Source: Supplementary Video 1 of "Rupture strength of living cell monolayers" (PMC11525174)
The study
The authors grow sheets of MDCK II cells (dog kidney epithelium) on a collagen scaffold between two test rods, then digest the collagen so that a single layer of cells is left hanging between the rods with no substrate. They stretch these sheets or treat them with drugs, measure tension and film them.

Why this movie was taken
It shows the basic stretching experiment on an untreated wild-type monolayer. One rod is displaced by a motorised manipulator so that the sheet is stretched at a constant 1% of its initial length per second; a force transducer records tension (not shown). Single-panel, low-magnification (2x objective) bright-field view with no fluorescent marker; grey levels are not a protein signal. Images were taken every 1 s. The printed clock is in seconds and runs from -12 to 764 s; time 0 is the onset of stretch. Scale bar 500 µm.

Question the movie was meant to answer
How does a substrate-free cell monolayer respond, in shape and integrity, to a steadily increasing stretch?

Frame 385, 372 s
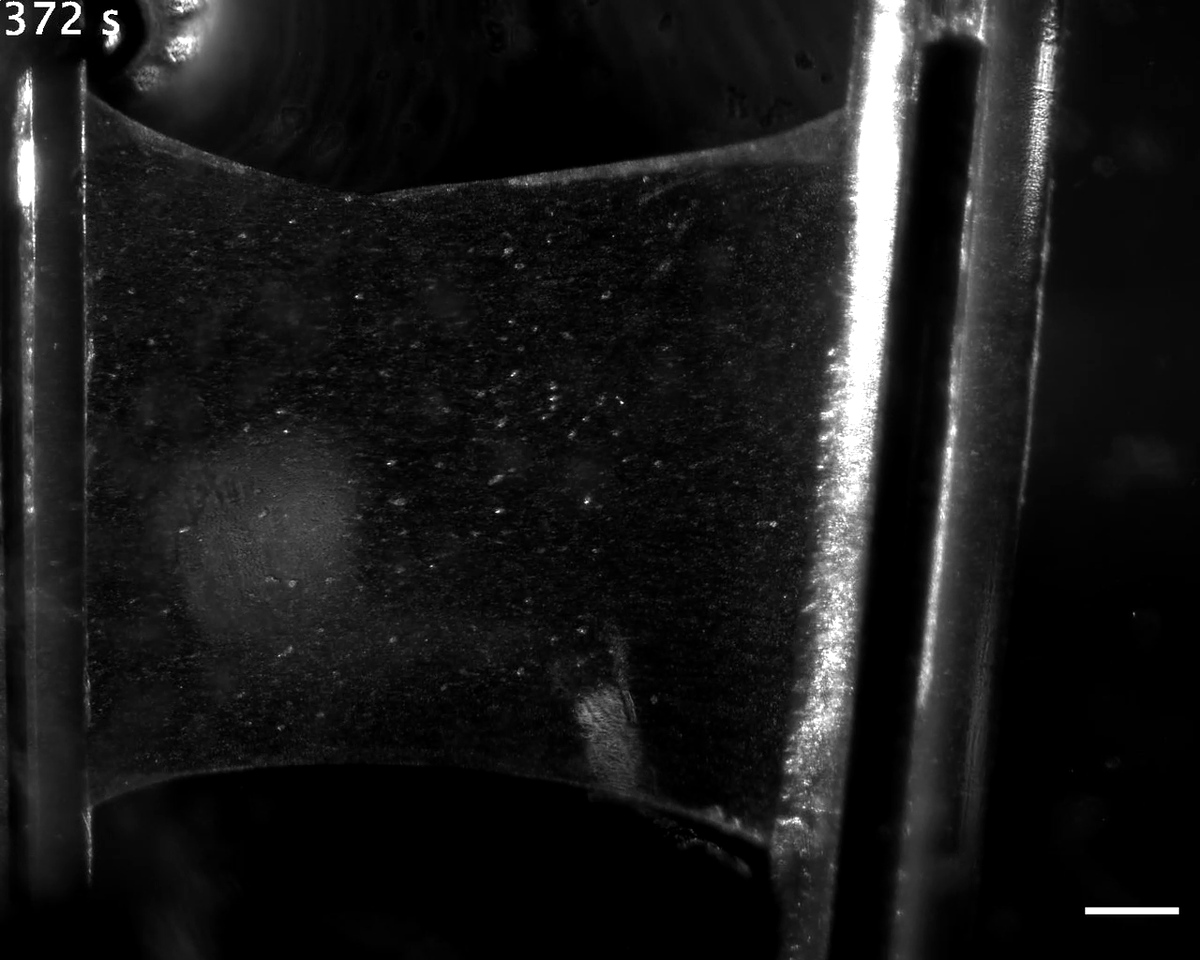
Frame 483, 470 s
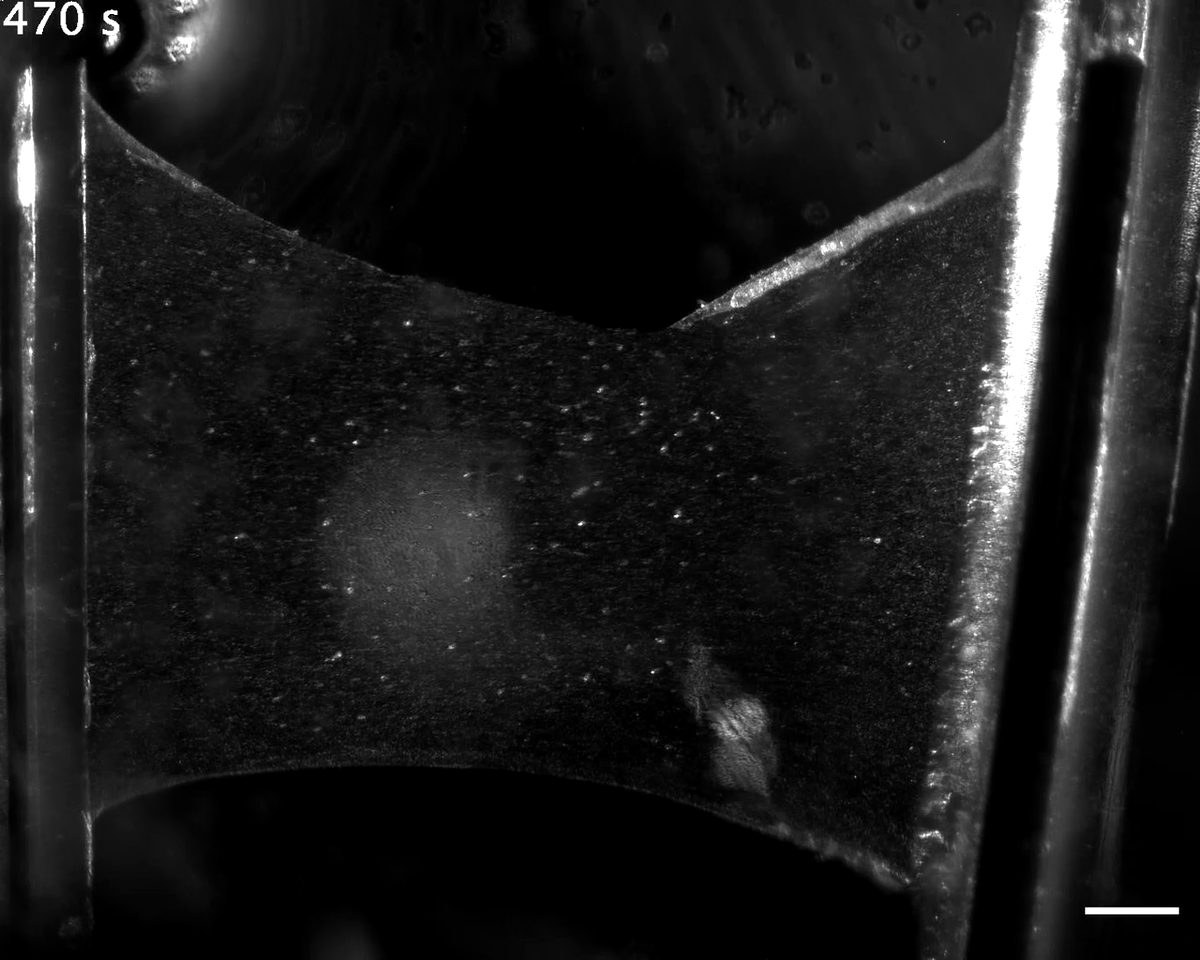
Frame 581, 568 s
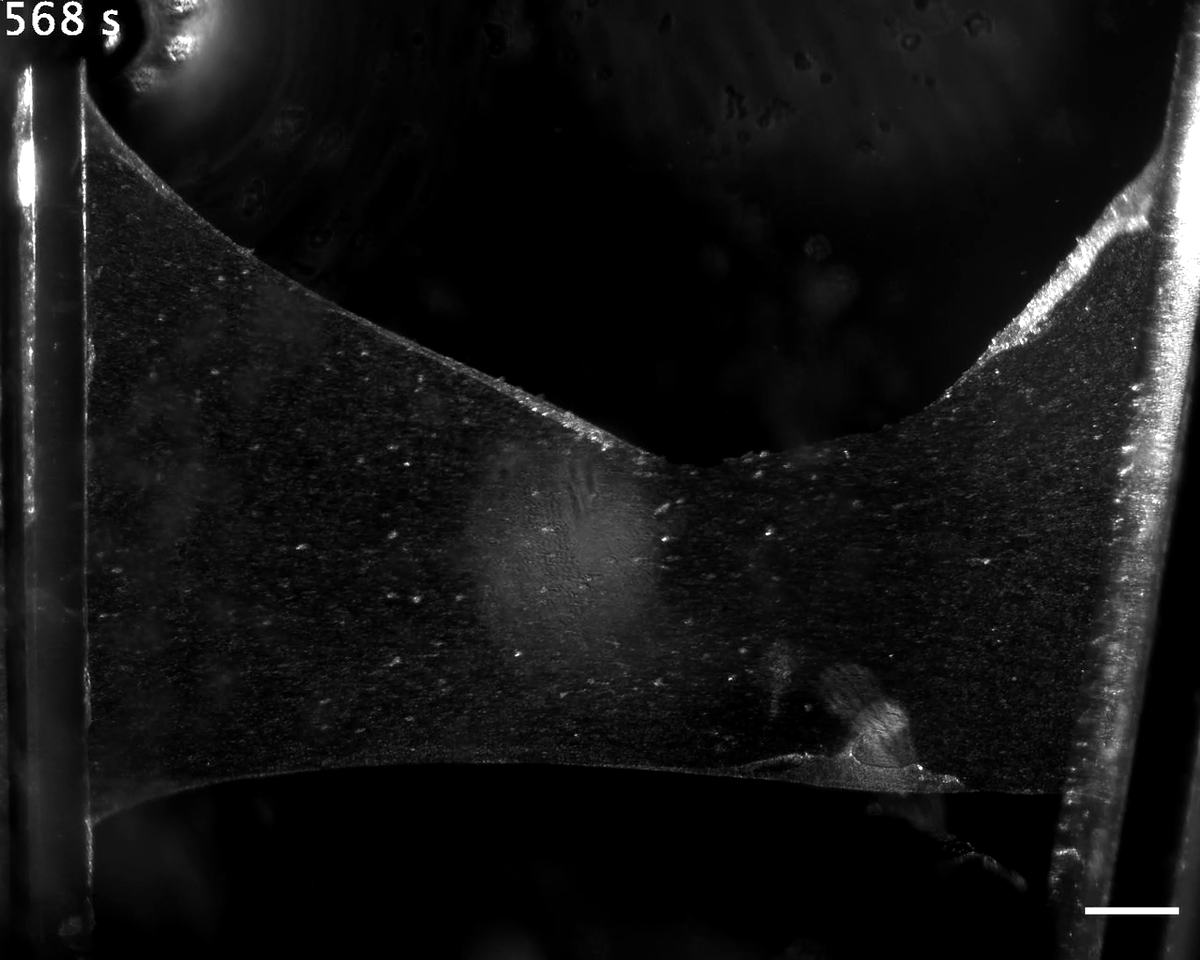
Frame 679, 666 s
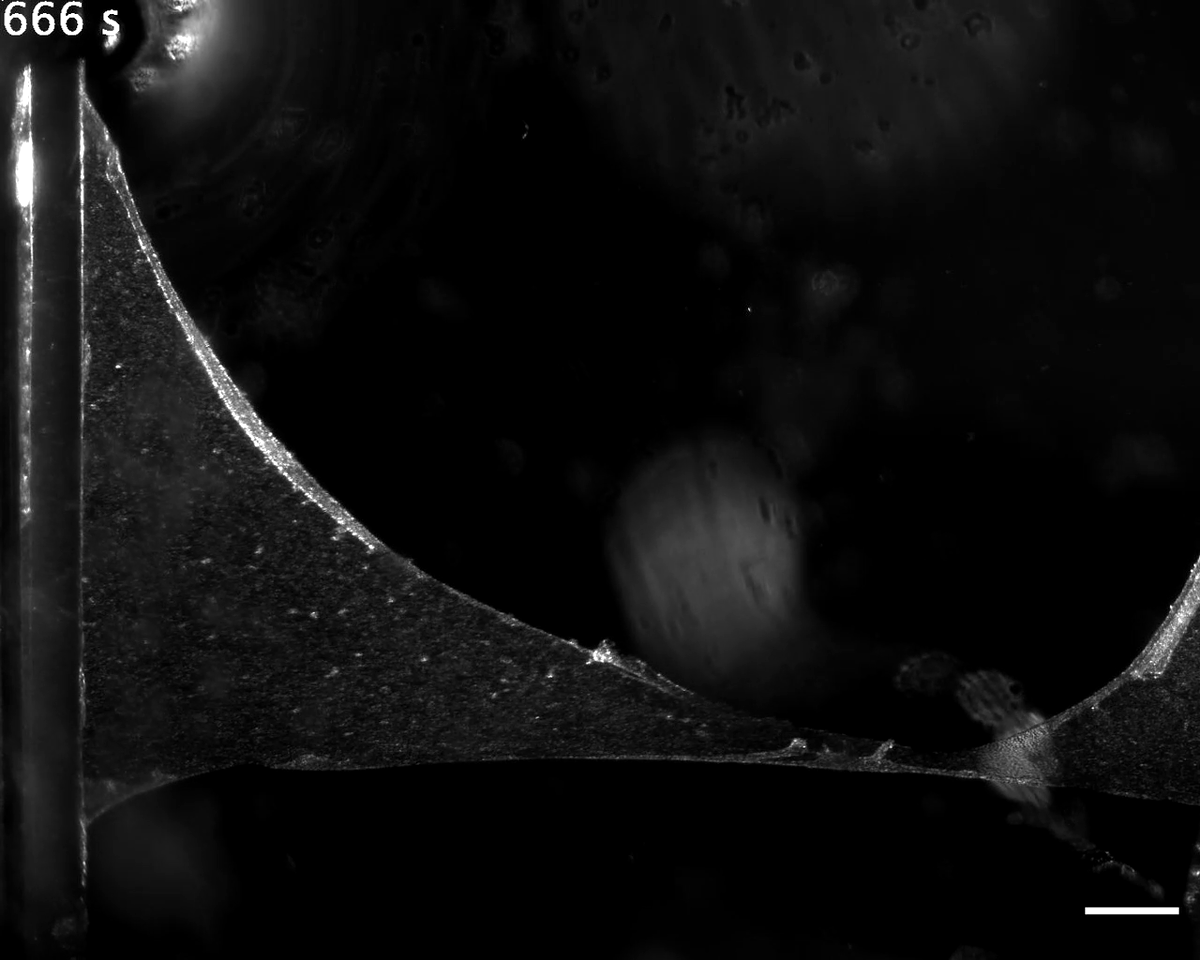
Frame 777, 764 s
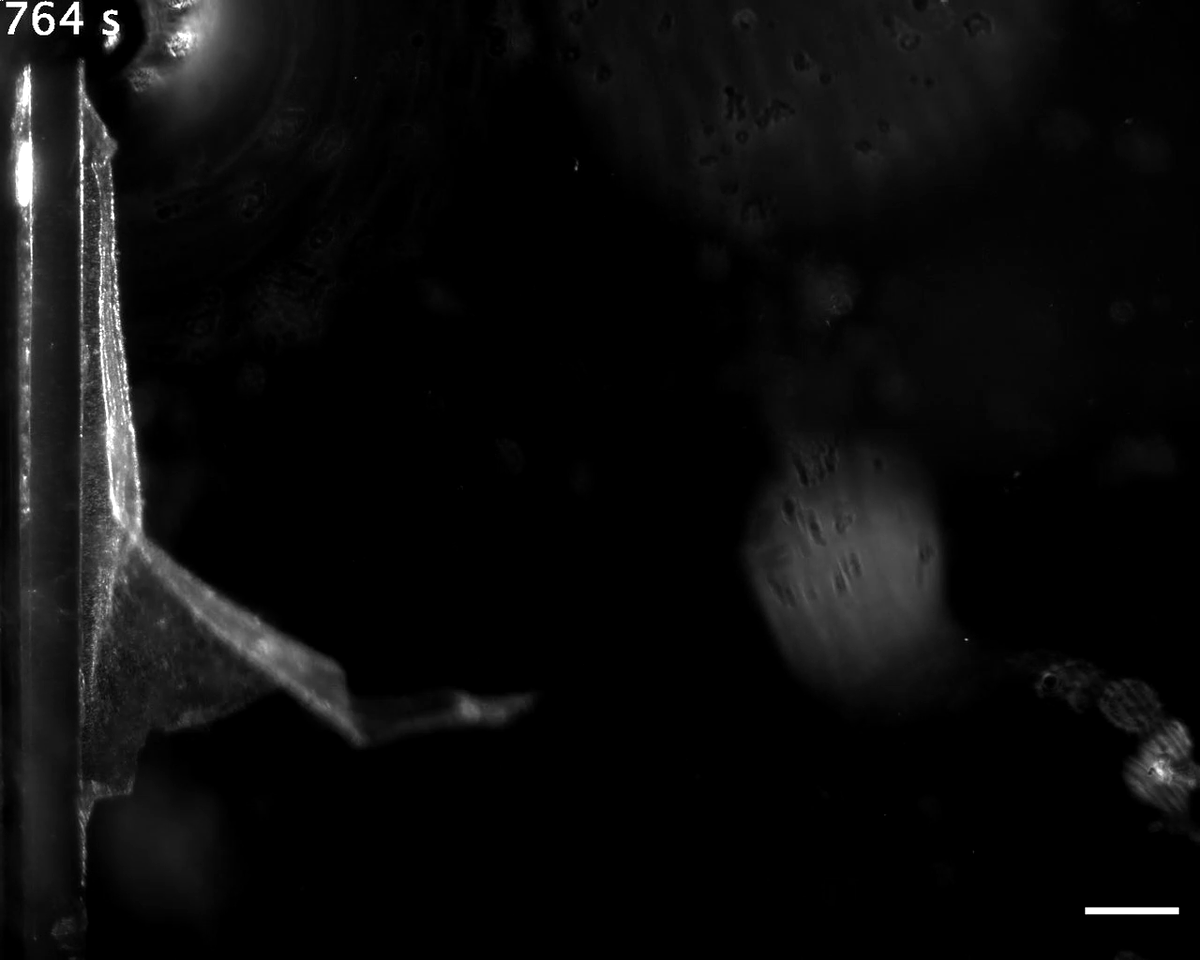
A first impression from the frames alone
A separate hole opens ahead of the tear and captures it. Seen in frames: a lens-shaped hole appears from about 612 s away from both margins, reaches about 0.25 mm by 628 s, enlarges abruptly at about 638-640 s to nearly 1 mm by 644 s, and the strand between hole and notch snaps within about 2 s. This is the only resolved interior hole. Inference: stress ahead of the tip may open junctions or rupture cells at a local defect. The streak is a suspect, but other pale arcs near the first-torn margin were stretched for hundreds of seconds without visibly opening, so a streak alone is not sufficient. The roughly 25 s slow phase before sudden growth suggests a critical hole size.

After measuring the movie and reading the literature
A second hole opens ahead of the tear
In one stretched sheet of dog kidney cells, while a tear was crossing it, a separate hole opened in intact tissue beside a streak present from the start, grew in steps for about half a minute, and then joined the tear.

What is seen is one event in one movie; its cause is untested, because the movie has no strain map, junction marker or viability dye.

A freestanding MDCK sheet pulled at 1%/s tears from its upper margin. Beside a pale streak further in, the tissue has normal grain until about 610 s. At 612-616 s the grain in one small patch falls from about 3.0 to 1.6 while neighbouring patches hold, and an object behind the sheet becomes visible through it. The tear tip is then about 0.9 mm away with intact sheet between. So a separate hole does open.

It first lengthens along the stretch axis. Its left end stays on the streak until about 630 s, then passes through. It measures about 0.21 x 0.10 mm at 628 s and 0.52 x 0.13 mm at 638 s (by eye), 0.64 x 0.47 mm at 640 s and 0.95 x 0.57 mm at 644 s, and joins the tear at 646 s. Meanwhile the tear approaches steadily: the strand thins from 0.55 mm at 608 s to 0.10 mm at 636 s. Loss of the strand therefore explains the sudden widening as well as a critical hole size does. A notch 'jump' I first reported was a tracking error. The streak is in the sheet from frame 1.

Five other movies: clear interior holes in two, NS-shRNA and calyculin, both without a notch. The NS-shRNA hole spreads within seconds with no slow phase; the calyculin holes grow slowly, then fast, and merge. DMSO has two openings beside the rods, one growing while a notch is present. DSP-shRNA and blebbistatin show none (the latter sampled every 3 s). No other hole started at a streak. These counts speak against needing either a notch or a streak.

The paper reports bulk cracks, counts first-crack positions and describes merging calyculin holes. Extended Data Fig. 1e appears to plot this movie's tear path, with a 632 s frame, without marking the hole; propagation is left to future work. Several figures, including Fig. 2, were not opened.

I commit to secondary bulk rupture beside a heterogeneity in a shrinking neck, then coalescence (about 70%); a coincidental bulk crack is the main rival (20%). Mapping defects before loading in replicate sheets would decide. Searches found no earlier report of this event, but coverage was thin.

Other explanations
(a) Independent bulk crack that happened to open late, notch and streak incidental, about 20%. For: bulk cracks come first in 30% of WT sheets at 1%/s, n=10; notch-free holes in NS-shRNA and calyculin. Against: here it appears only when the neck is about 1/3 of the sheet width, and touching the streak.
(b) Notch-tip stress alone, streak incidental, about 8%. For: tear approaching. Against: opening 0.85-0.9 mm from the tip and on the streak's flank.
(c) Hole present before loading or joined to the notch from the start, under 2%: rejected by checks.
(d) Focus, illumination or compression artefact, under 1%: rejected by the object seen through it, bright rims and coalescence.
(e) Critical hole size behind the jump: a rival for the growth law only; not separable from strand loss, and not supported by a check.

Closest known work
PMC11525174 (opened; nearest): same system; bulk cracks, and calyculin holes that merge. Left as new: one secondary hole opening ahead of a travelling edge tear, beside a feature visible from the start, and captured by it.
PMC13370384 (opened by keyword): MDCK islands, contact rupture under large stretch; no freestanding sheet or notch-hole coalescence in the passages found.
PMC13469578 (abstract only): spontaneous holes in MDCK monolayers on soft substrates; no external stretch or notch.
PMC7101206 (abstract only): cavity growth in stretched soft solids; not cells.
PMC5513519 (abstract only): ductile fracture as void nucleation, growth and coalescence; the standard engineering idea.
PMC6218008 (abstract only): cell-separation cracks in Arabidopsis epidermis.
Ductile tearing in Trichoplax is remembered only; the search did not return it.

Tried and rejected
Intensity threshold for early hole area: failed because of the defocused object seen through it. Texture segmentation before about 632 s: unreliable against sheet noise, so early sizes are by eye. Template tracking of the streak to frame 1: locked on to the blob, replaced by crops. Automatic notch tip: contaminated by rod and flap before about 590 s and wrong in x by about 70 px near 624 s (a check against); the jump I first reported from it is withdrawn. 'Only resolved interior hole' holds in this movie by eye, not across movies. The reader's point that other pale arcs stretched without opening was not measured. The pale vertical band in the blebbistatin movie extends outside the sheet, so it is no fair control. DMSO openings reach or adjoin a rod, so they are no longer counted as clear interior holes.

